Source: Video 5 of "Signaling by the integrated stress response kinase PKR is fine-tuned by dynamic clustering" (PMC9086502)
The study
The authors use live imaging of cultured human H4 neuroglioma cells to examine how PKR, a kinase that senses double-stranded RNA and acts in the integrated stress response, behaves when it is activated. Endogenous PKR is depleted by CRISPR interference and replaced with PKR carrying the red fluorescent protein mRuby.

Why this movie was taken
It is part of a set that compares the position of PKR with that of membrane-bound organelles. Red is mRuby-PKR, stably expressed. Green is ERmox-GFP, a transiently expressed marker of the endoplasmic reticulum (ER). The cells were transfected with 2 µg/ml poly I:C, a synthetic double-stranded RNA mimic that activates PKR, 60 min before imaging began. Single merged-colour panel, a close-up view by live superresolution spinning-disk confocal microscopy. One image every 5 s for 2 min; the printed clock runs from 0 to 120 sec. Scale bar 2 µm.

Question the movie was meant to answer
How is the mRuby-PKR signal distributed and how does it move relative to the ER over these two minutes, and what spatial relationship, if any, do the two have?

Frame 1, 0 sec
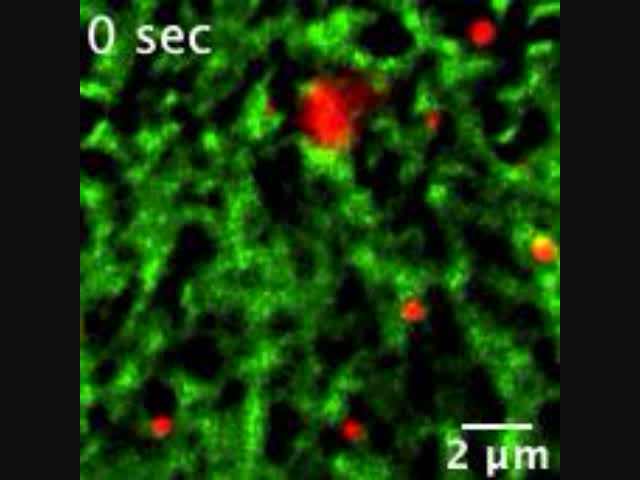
PKR is a soluble cytosolic kinase that guards against viral RNA. Its paired RNA-binding domains grip double-stranded RNA, bringing kinase domains together so that they dimerise and phosphorylate each other. Active PKR then phosphorylates eIF2α, which throttles translation initiation. Much translation takes place on ribosomes at the ER surface, so it matters whether activated PKR gathers on that membrane or stays free in the cytosol.

An hour after poly I:C delivery, this cell already holds mRuby-PKR in compact assemblies: several round puncta about 0.5–0.7 µm across, plus one irregular body of roughly 2 µm with a dimmer lobe. Little PKR is visible between them, although display contrast could hide a diffuse pool. The puncta are probably PKR concentrated on poly I:C, but the label alone does not show that they are active, and the large body could instead be an aggregate or a lysosome holding mRuby.

The ER forms a dense meshwork of tubules and sheets with cytosolic gaps. Most puncta lie in or beside those gaps; one overlaps ER signal, and ER borders part of the large body. In so crowded a network, contact by chance is likely, so a real attachment should show as PKR and ER moving together over the next two minutes.

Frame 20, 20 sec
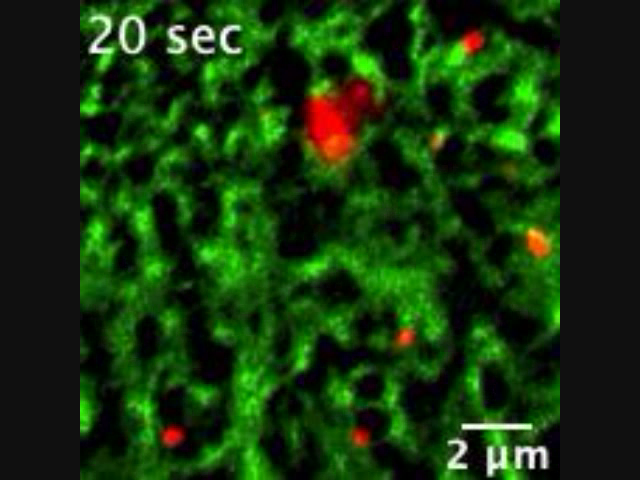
The PKR assemblies stay compact while the ER around them rebuilds quickly: tubules and sheet edges shift and gaps open and close between successive 5 s images, though some of this may be membrane moving through the focal plane. Most puncta end only 0.3–0.5 µm from where they began after 20 s, far less than a body this size would diffuse in water, so they are probably hindered by crowded cytoplasm, ER or cytoskeleton, or by a tether.

One central punctum travels about 0.8 µm, mostly in the first 10 s, then nearly stops. That could be a brief push or cytoplasmic flow; the track is too short to show motor transport. The uppermost punctum, first in a gap, meets ER at 15 s by stepping about 0.5 µm toward a junction that thickens beside it, and still abuts it at 20 s. PKR and membrane both contribute to this encounter, which could be chance or the start of binding. The punctum that overlapped ER still does, and ER signal now overlaps the lower end of the large body, so longer-lived attachment remains possible for these two.

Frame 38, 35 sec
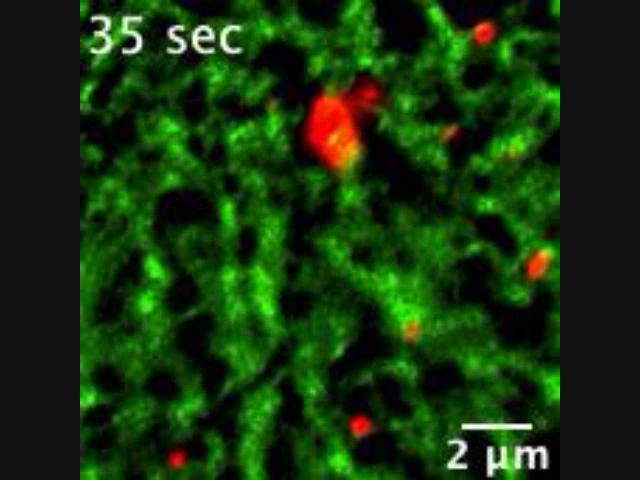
The ER keeps remodelling around PKR assemblies that neither fuse, split nor visibly dissolve. In one region, broad ER patches give way by 30–35 s to elongated, roughly parallel strands with changing cytosolic gaps, probably tubules and sheet edges pulled or guided along the cytoskeleton, with some membrane entering the focal plane. The puncta move only about 0.2–0.7 µm in 15 s and in different directions, so whole-cell drift cannot account for it all; local jostling in crowded cytoplasm fits better.

Contacts with ER differ between assemblies. The uppermost punctum still touches membrane at 25 s, then moves about 0.6 µm back toward the gap and is clear of bright ER by 35 s, supporting a passing encounter. The central one comes to lie on an ER edge and looks dimmer at 35 s, perhaps by moving out of focus. The long-overlapping punctum shifts about 0.7 µm, mostly between 25 and 30 s, and still overlaps ER, as does the large body's lower end. Because the surrounding membrane also changes shape, persistent overlap at these two does not yet prove tethering.

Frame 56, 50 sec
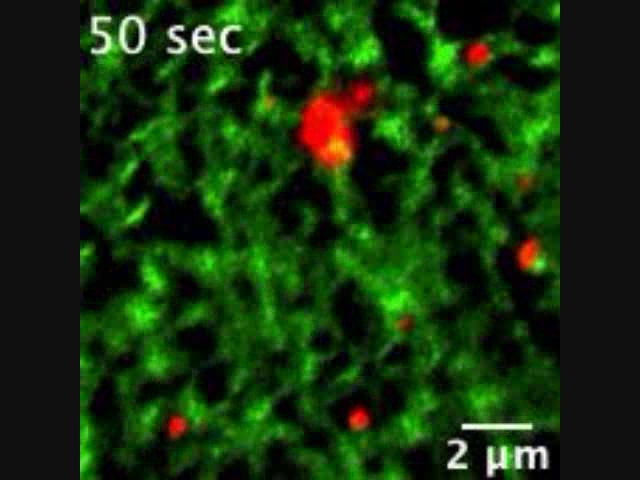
The PKR assemblies remain discrete, but their mobility and ER contacts increasingly differ. The lower-left punctum moves about 1 µm toward the cluster of other assemblies in 15 s, in nearly equal steps, while the bright punctum nearest it shifts only about 0.2 µm. This rules out whole-field drift and suggests a local push: cytoplasmic flow, cytoskeletal movement or dragging by membrane. At roughly 0.07 µm/s it is slow for sustained microtubule-motor transport.

The uppermost punctum regains ER contact at a tubule junction at 40 s and stays near membrane, so its encounters recur. The central one keeps to the edge of a bright ER patch, but its mRuby signal falls to about half by 50 s; it is probably leaving focus, although loss of PKR is possible. The long-overlapping punctum keeps ER over its centre through 45 s, then shows ER mainly along one side, beside a cytosolic gap, which favours apposition over mixing. ER still overlaps the large body's lower end.

The parallel ER strands largely break into shorter mesh by 40 s, weakening the idea of stable cytoskeletal guidance. Faint puncta fade and reappear, probably by crossing the focal plane.

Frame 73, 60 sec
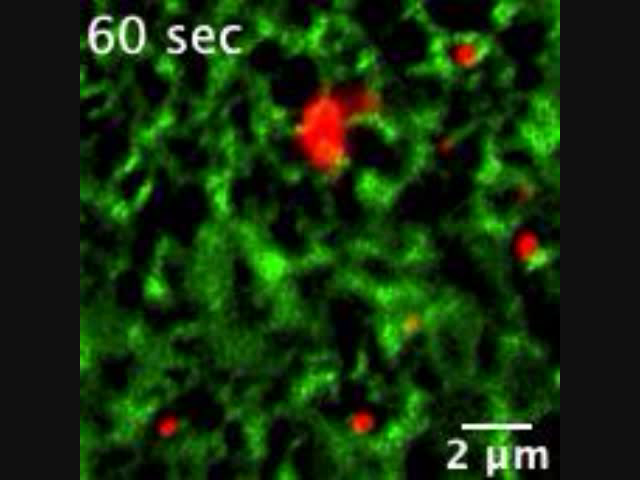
The PKR assemblies persist as separate bodies, moving only about 0.1–0.4 µm for the bright puncta, while the ER mesh around them is largely rearranged. The lower-left punctum stops its earlier run and drifts about 0.25 µm sideways, which favours a transient push over sustained transport.

The long-overlapping punctum gives the best hint of attachment so far: it shifts about 0.25 µm and the small ER patch on its flank ends up displaced by about the same amount. At 55 s, however, the nearest ER lies beneath the punctum rather than on that flank, so either the contact swings loosely or a different piece of membrane has taken its place. A tether or local crowding could explain this, and the step is too small to decide. The uppermost punctum remains at ER junctions and is now partly encircled by membrane, while the central one, still dim, comes to overlap an ER patch.

The large body's lobe dims and spreads without detaching, perhaps deforming or tilting out of focus. ER overlap at its lower end shrinks toward the edge, weakening the case for fixed attachment there. A faint punctum ends up at the tip of a thin ER tubule, but earlier dimming prevents calling this co-transport.

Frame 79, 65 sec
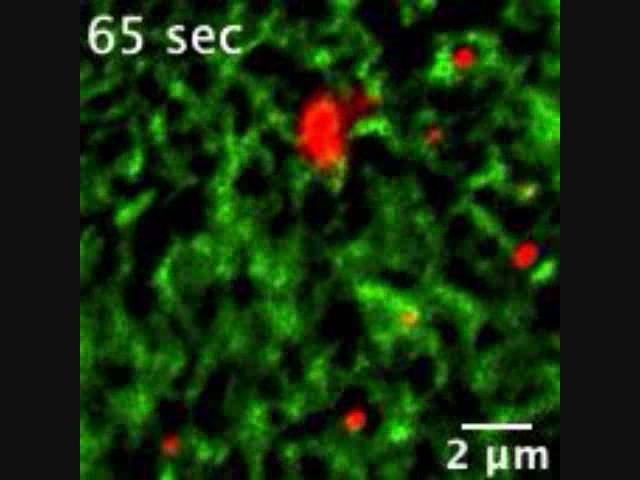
The best candidate for ER attachment weakens in this single 5 s step. The punctum with an ER patch on its flank shifts about 0.25 µm, but the patch moves farther and a dark gap opens between them. Their earlier shared shift is therefore better explained by local crowding than by a firm tether, although the end of a thin ER strand now lies near the punctum's other side.

Contacts elsewhere follow no common rule. ER now nearly rings the uppermost punctum, which barely moves, so membrane may be caging it rather than binding it. The dim central punctum keeps overlapping its ER patch as both reshape. The faint punctum at a tubule tip moves about 0.5 µm and the tubule is no longer visible, which argues against stable coupling.

The lower-left punctum jumps about 0.55 µm away from the other assemblies and dims, probably leaving focus. The large body persists, with ER still touching its lower end and lobe.

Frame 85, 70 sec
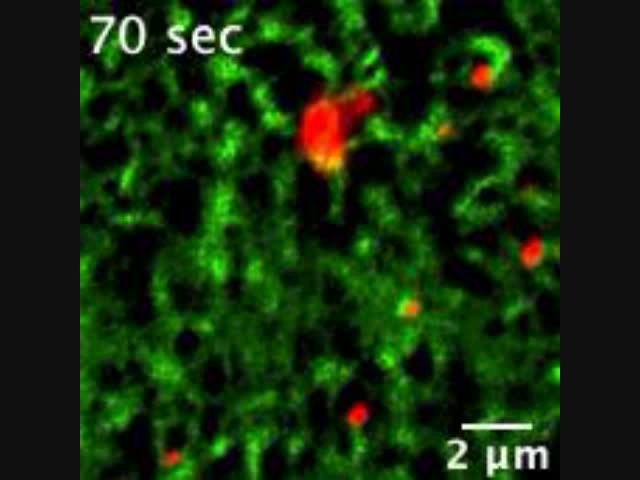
The ER keeps reshaping around PKR assemblies that stay intact, and in this 5 s step contacts are both lost and regained. The punctum whose flanking patch pulled away has now lost that patch and the nearby strand end as well. It moves only about 0.2 µm, so neither contact was holding it in place.

The uppermost punctum shifts about 0.7 µm from inside its ER ring to the open end of what is now a hook, touching the membrane there. Any cage was therefore leaky, although the hook's similar drift leaves shared movement possible. The central punctum keeps a small ER spot at its side after the longer bright strand there disappears. The faint punctum near the large body again meets the end of an ER strand.

ER overlap widens at the large body's lower end, so the earlier shrinkage was reversible. Its lobe sharpens and brightens, which favours tilting or refocusing over dispersal of PKR. The lower-left punctum continues outward by about 0.4 µm.

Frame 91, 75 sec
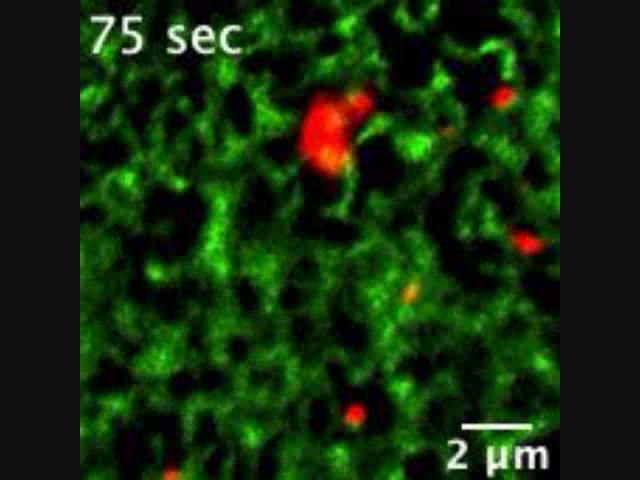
PKR and ER keep changing position around one another, and the clearest hint of shared movement is now at the uppermost punctum. It moves about 0.9 µm in 5 s, and the hooked ER strand shifts the same way. The strand end moves only about 0.5 µm, however, and a dark gap of roughly 0.2 µm opens between the two, so the contact of 5 s earlier is lost. Local flow carrying both fits better than a rigid link.

The central punctum shifts about 0.45 µm and its distinct flanking ER spot is gone, yet it still overlaps ER. The bright punctum nearest the lower-left one barely moves in an ER-poor gap, so confinement does not require visible ER contact. The bright punctum below the uppermost one changes from upright to elongated sideways; deformation, rotation or movement during exposure could explain this.

ER overlap at the large body's lower end weakens again, although a strand still runs along that side. The lower-left punctum moves another 0.5 µm outward, to the edge of view.

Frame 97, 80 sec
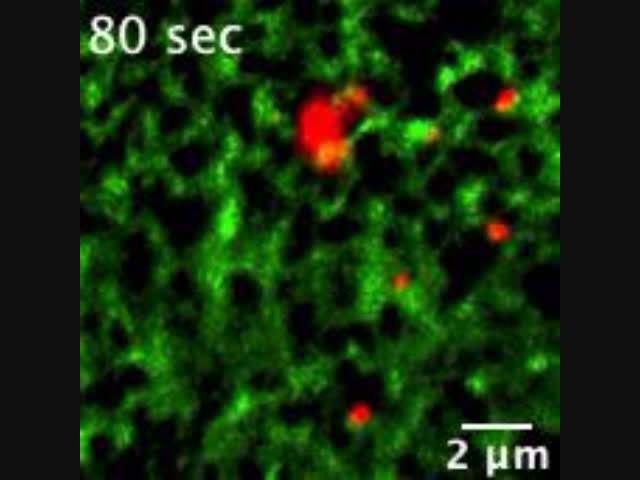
The ER network reorganises again while the PKR assemblies stay discrete, so neighbouring membrane keeps changing without visibly dispersing PKR. The uppermost punctum nearly halts, moving about 0.1 µm, as the hooked strand is replaced by membrane around most of a cytosolic gap, with the punctum on its rim. Their earlier shared movement has not continued, which favours local flow or loose contact over a rigid tether.

The punctum below it moves about 0.9 µm, roughly along its former long axis, and becomes round. A soft assembly relaxing could explain this, but so could rotation or movement during exposure.

The faint punctum and a bright ER patch meet by moving in different directions, a fresh encounter rather than co-transport. The central punctum shifts about 0.4 µm and overlaps less ER signal, though membrane still flanks it. ER overlap at the large body's lower end strengthens as a compact spot, so this site remains the most recurrent contact. The lower-left punctum is no longer in view.

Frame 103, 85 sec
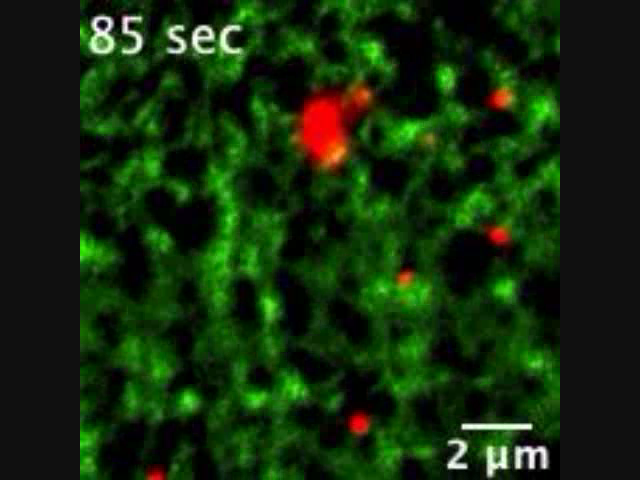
The PKR assemblies nearly stall while the ER around them is remade, so punctum position is not strongly set by nearby membrane. Most puncta move only about 0.1–0.2 µm in 5 s, and the one in the lower ER-poor gap about 0.3 µm, still without extensive ER contact.

The rim of ER around the gap beside the uppermost punctum breaks up, yet the punctum barely shifts and still overlaps membrane on one flank. The central punctum exchanges an upright ER strand for a broader patch just beneath it, so contact persists although the neighbouring membrane changes shape. The punctum below the uppermost one stays on the edge of a cytosolic gap that now looks rounder, perhaps filled by an unlabelled organelle.

The faint punctum dims as it separates slightly from its ER patch, probably leaving focus. ER overlap at the large body's lower end narrows again to one edge. A punctum reappears at the lower-left border, probably the one that left view, which argues against its having dissolved.

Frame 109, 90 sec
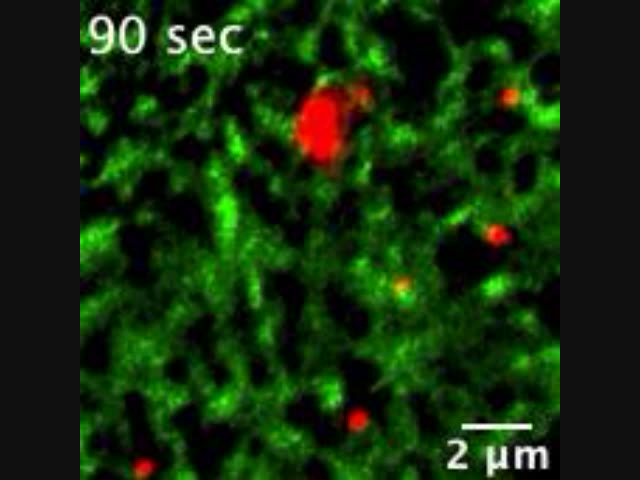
The ER is remade more thoroughly than the PKR assemblies move, so contacts keep turning over while PKR stays condensed. Most bright puncta shift only 0.1–0.3 µm. Meanwhile a long ER strand shortens into a thicker, brighter segment and nearby mesh gives way to hazier, sheet-like membrane, although tilting through focus could contribute.

The large body loses the ER overlap at its lower end, and ER now touches its top edge instead. Some overlap had been present there in every image since the start, so this ends the longest-lasting contact so far, about 85 s. It was not permanent, but because the body itself hardly moved, its duration cannot separate a slow-releasing tether from membrane simply crowded against a near-stationary body. The central punctum does the opposite, moving about 0.2 µm onto the ER patch beneath it and dimming slightly, so it may lie partly above or below the membrane.

The gap beside the punctum below the uppermost one becomes irregular, weakening my guess of a round organelle there. The faint punctum is no longer visible, probably out of focus. The lower-left punctum comes fully into view, compact and away from bright ER, supporting its survival.

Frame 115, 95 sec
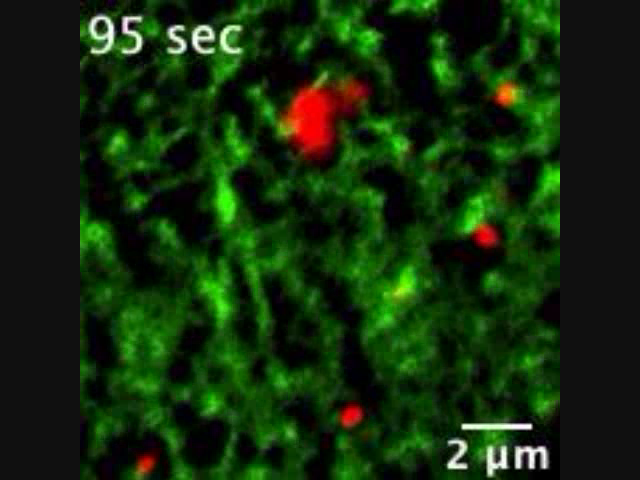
The ER again closes in on PKR assemblies that hardly move, so new contacts form mainly because the membrane rearranges. The punctum below the uppermost one shifts about 0.35 µm, while a thin strand nearby is replaced by a thick ER patch that now abuts it. Its cytosolic gap flattens, which further weakens the idea of a round organelle there. The uppermost punctum moves only about 0.1 µm yet gains stronger ER overlap on one flank.

The central punctum fades almost completely into a brightening ER patch. It has probably slipped above or below focus; dissolution is possible, but this single step cannot separate them.

The large body shifts about 0.3 µm and its lobe looks more broadly joined to it, consistent with one deformable or tilting structure. A thin ER strand still touches its top, and overlap appears on its left flank. The two lower puncta stay compact in ER-poor gaps, so PKR assemblies evidently persist without extensive ER contact.

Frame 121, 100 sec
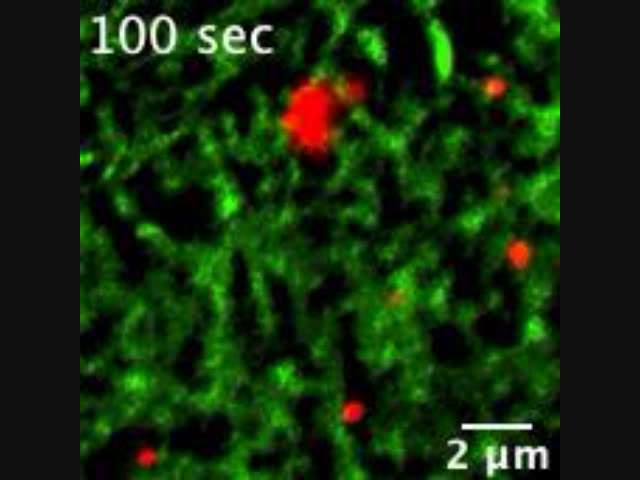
The PKR assemblies again differ sharply in mobility, and the newest ER contact fails within one 5 s step. The punctum below the uppermost one moves about 1.1 µm away from the thick ER patch that had just abutted it, while that patch dims slightly but stays put. It was therefore not firmly held there; cytoplasmic flow or a cytoskeletal push could have moved it. It now overlaps weaker ER signal, and membrane mesh fills much of the gap it left.

The central punctum can be picked out again as a small spot because the ER patch over it dims, not because it has recovered: its mRuby signal is still only about half that of 10 s ago. It lies about 0.2 µm from its last position. Loss of focus remains the likelier cause, but this image alone does not exclude partial dissolution. The uppermost punctum shifts about 0.4 µm and loses most of the bright ER on its flank.

ER signal now lies at the large body's top, near the junction with its lobe, and only weakly on its left flank. The two lower puncta move just 0.1–0.2 µm, still away from bright ER.

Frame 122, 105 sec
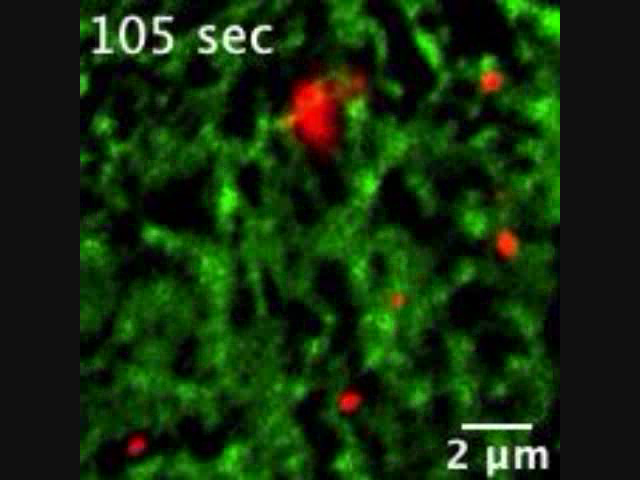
The PKR assemblies make small moves while the ER around them is again extensively remade. Four bright puncta shift about 0.2–0.45 µm in roughly the same direction, but the central punctum and a nearby bright ER patch barely move. That rules out simple whole-field drift; local cytoplasmic flow could contribute, or the match could be chance.

The punctum that had jumped away from the thick ER patch comes back about 0.45 µm toward it without touching. This partial return suggests elastic crowding or confinement rather than directed transport. The uppermost punctum, which had just lost its bright flanking ER, now meets a different small patch on its top edge, so its contacts keep changing partners.

The large body's lobe dims and spreads into a broader bridge overlapping ER, and overlap strengthens on the body's left edge. Tilting through focus explains this as well as deformation does. The two lower puncta move 0.3–0.45 µm within ER-poor gaps, so PKR can stay condensed and mobile without visible ER contact.

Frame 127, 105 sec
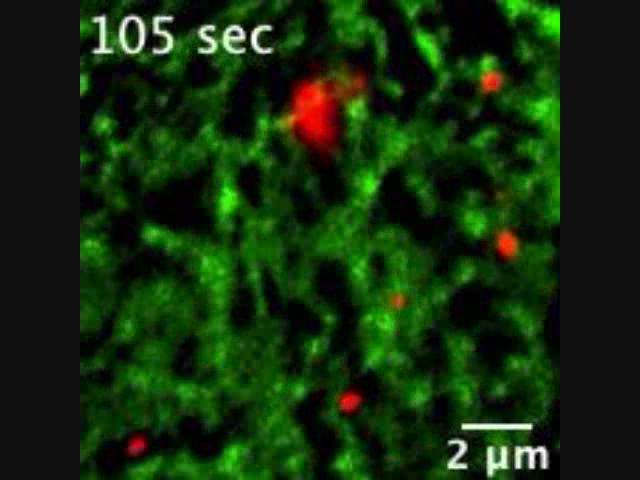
The PKR assemblies and the ER show no change here because no new biological time has passed: the clock still reads 105 sec, and this is the same 5 s image held on display. The unchanged contacts, such as the small ER patch on top of the uppermost punctum and the overlap on the large body's left edge, are therefore not evidence of stable attachment, nor does the stillness mean that PKR has stopped moving.

The hold also limits what earlier steps can show. PKR and ER positions are known only every 5 s, so each reported shift is a net displacement. A punctum could touch, leave and regain ER between images, and brief fast runs along the cytoskeleton could be averaged into a slow apparent speed. Whether the newest contacts outlast one step remains open until the next image.

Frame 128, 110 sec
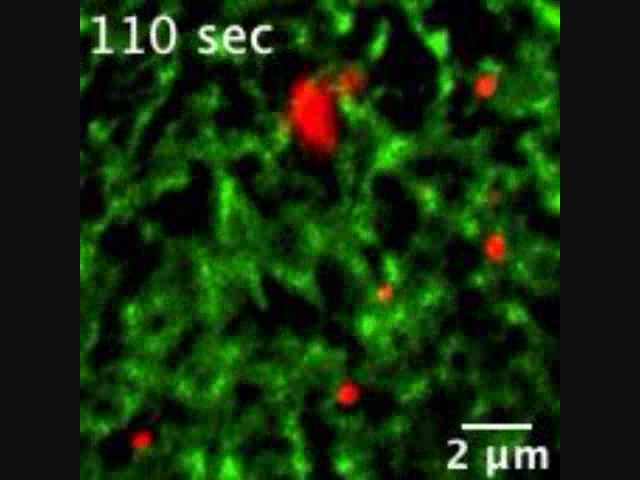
PKR puncta and ER in one part of the cell now drift the same way, the pattern expected if cytoplasm carries both rather than a tether linking them. The central punctum moves about 0.4 µm and the punctum below the uppermost one about 0.35 µm in broadly the same direction, and the bright ER patch beneath the central punctum goes that way too. The patch travels farther, about 0.6 µm, and its distance from the punctum widens, so the two are not rigidly coupled. The lower-left punctum moves about 0.2 µm on a different course, so the drift is local.

The central punctum also brightens, supporting a return to focus, and meets the end of a short ER strand that was not evident 5 s earlier. The small ER patch on the uppermost punctum dims but stays at its upper edge, so that contact has outlasted one step, and hazier membrane now lies at its side.

The large body's lobe returns to a compact knob beside ER, showing that its spreading was reversible. Overlap on the body's left edge weakens. The lower punctum remains condensed as its gap narrows.

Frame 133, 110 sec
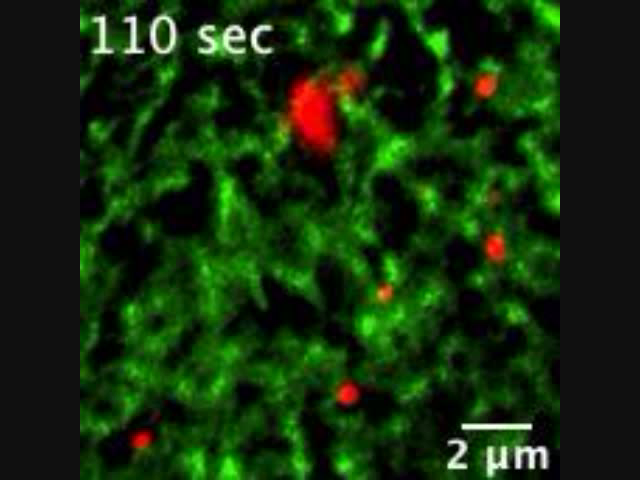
The PKR assemblies and the ER show no new behaviour, because the clock still reads 110 sec and this is the same 5 s image held on display. The central punctum still meets the end of the short ER strand, and the large body's knob still lies beside ER, but this held image cannot show whether either contact lasts.

The held image also shows how far overlap can be trusted. Typical membrane contact sites bring surfaces within 10–30 nm [PMC10088059], well below what this microscope resolves. A punctum that appears to touch ER could therefore be bound to it, merely beside it, or slightly above or below it. Shared movement across successive images remains the better test. By that test no PKR assembly has yet followed one recognisable piece of ER for long. Even the longest overlaps, about 85 s at the large body's lower end and 45 s across the once-overlapping punctum, ended while the assemblies stayed condensed.

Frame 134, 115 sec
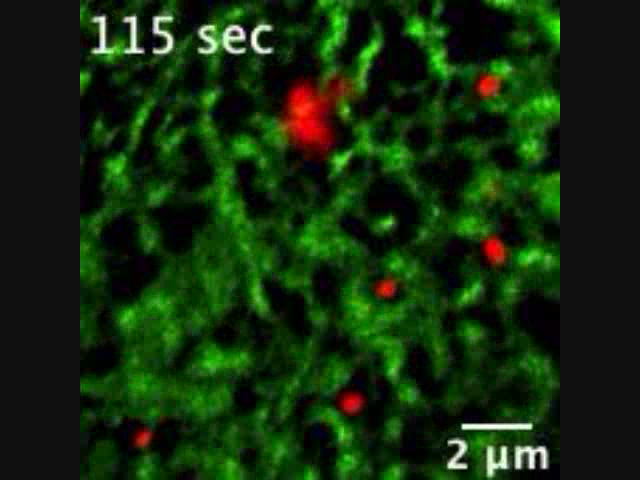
The PKR assemblies nearly stall while the ER around them is remade again, so turnover of contacts here comes mainly from the membrane. Four of the five bright puncta shift only about 0.1 µm. The central punctum loses the short ER strand it had just met, and the bright patch beneath it dims and breaks up. It now shows little ER overlap and a thin dark margin, so that contact lasted about one step and was not holding the punctum in place. Its mRuby signal is again nearly as strong as at the start, evidence that its earlier fading was defocus rather than loss of PKR. Nearby, an elongated cytosolic gap becomes rounder around an isolated ER spot, perhaps a tubule crossing the focal plane.

The uppermost punctum keeps ER at its upper edge for a third image in a row, although that patch slides about 0.4 µm around it, which suggests a loose contact. The lower punctum moves about 0.3 µm and stays mostly in its gap, although a curved ER strand now runs close by.

The large body looks broader, dimmer and uneven inside, and its lobe fades and draws closer. It may be several packed PKR assemblies, or one irregular body tilting through focus; nothing has separated from it.

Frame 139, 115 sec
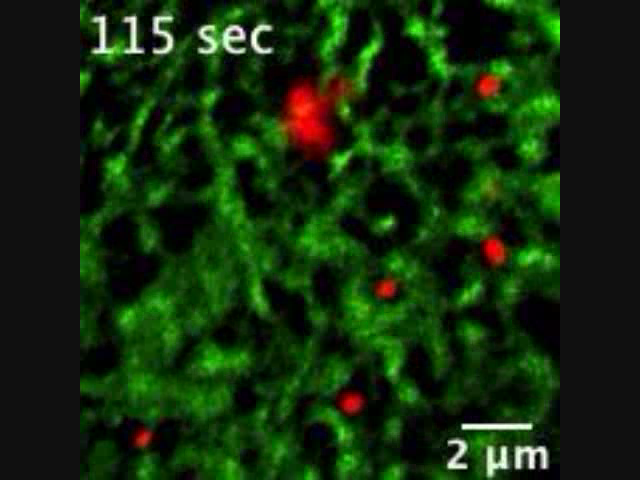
The PKR assemblies and the ER show no new change: the clock still reads 115 sec and this is the same image held on display, so the unchanged contacts are not evidence of attachment.

This arrangement does suggest why PKR so often sits in gaps. The central, lower and lower-left puncta each have at least part of their border free of ER signal, as expected if a cytosolic body about half a micrometre across takes up space that ER cannot enter. ERmox-GFP is known to fill the ER lumen, whereas PKR is cytosolic, so overlapping signals probably reflect ER passing beside, above or below an assembly rather than true mixing. Simple exclusion could therefore place puncta at ER borders without any specific binding, although a weak or brief interaction remains possible.

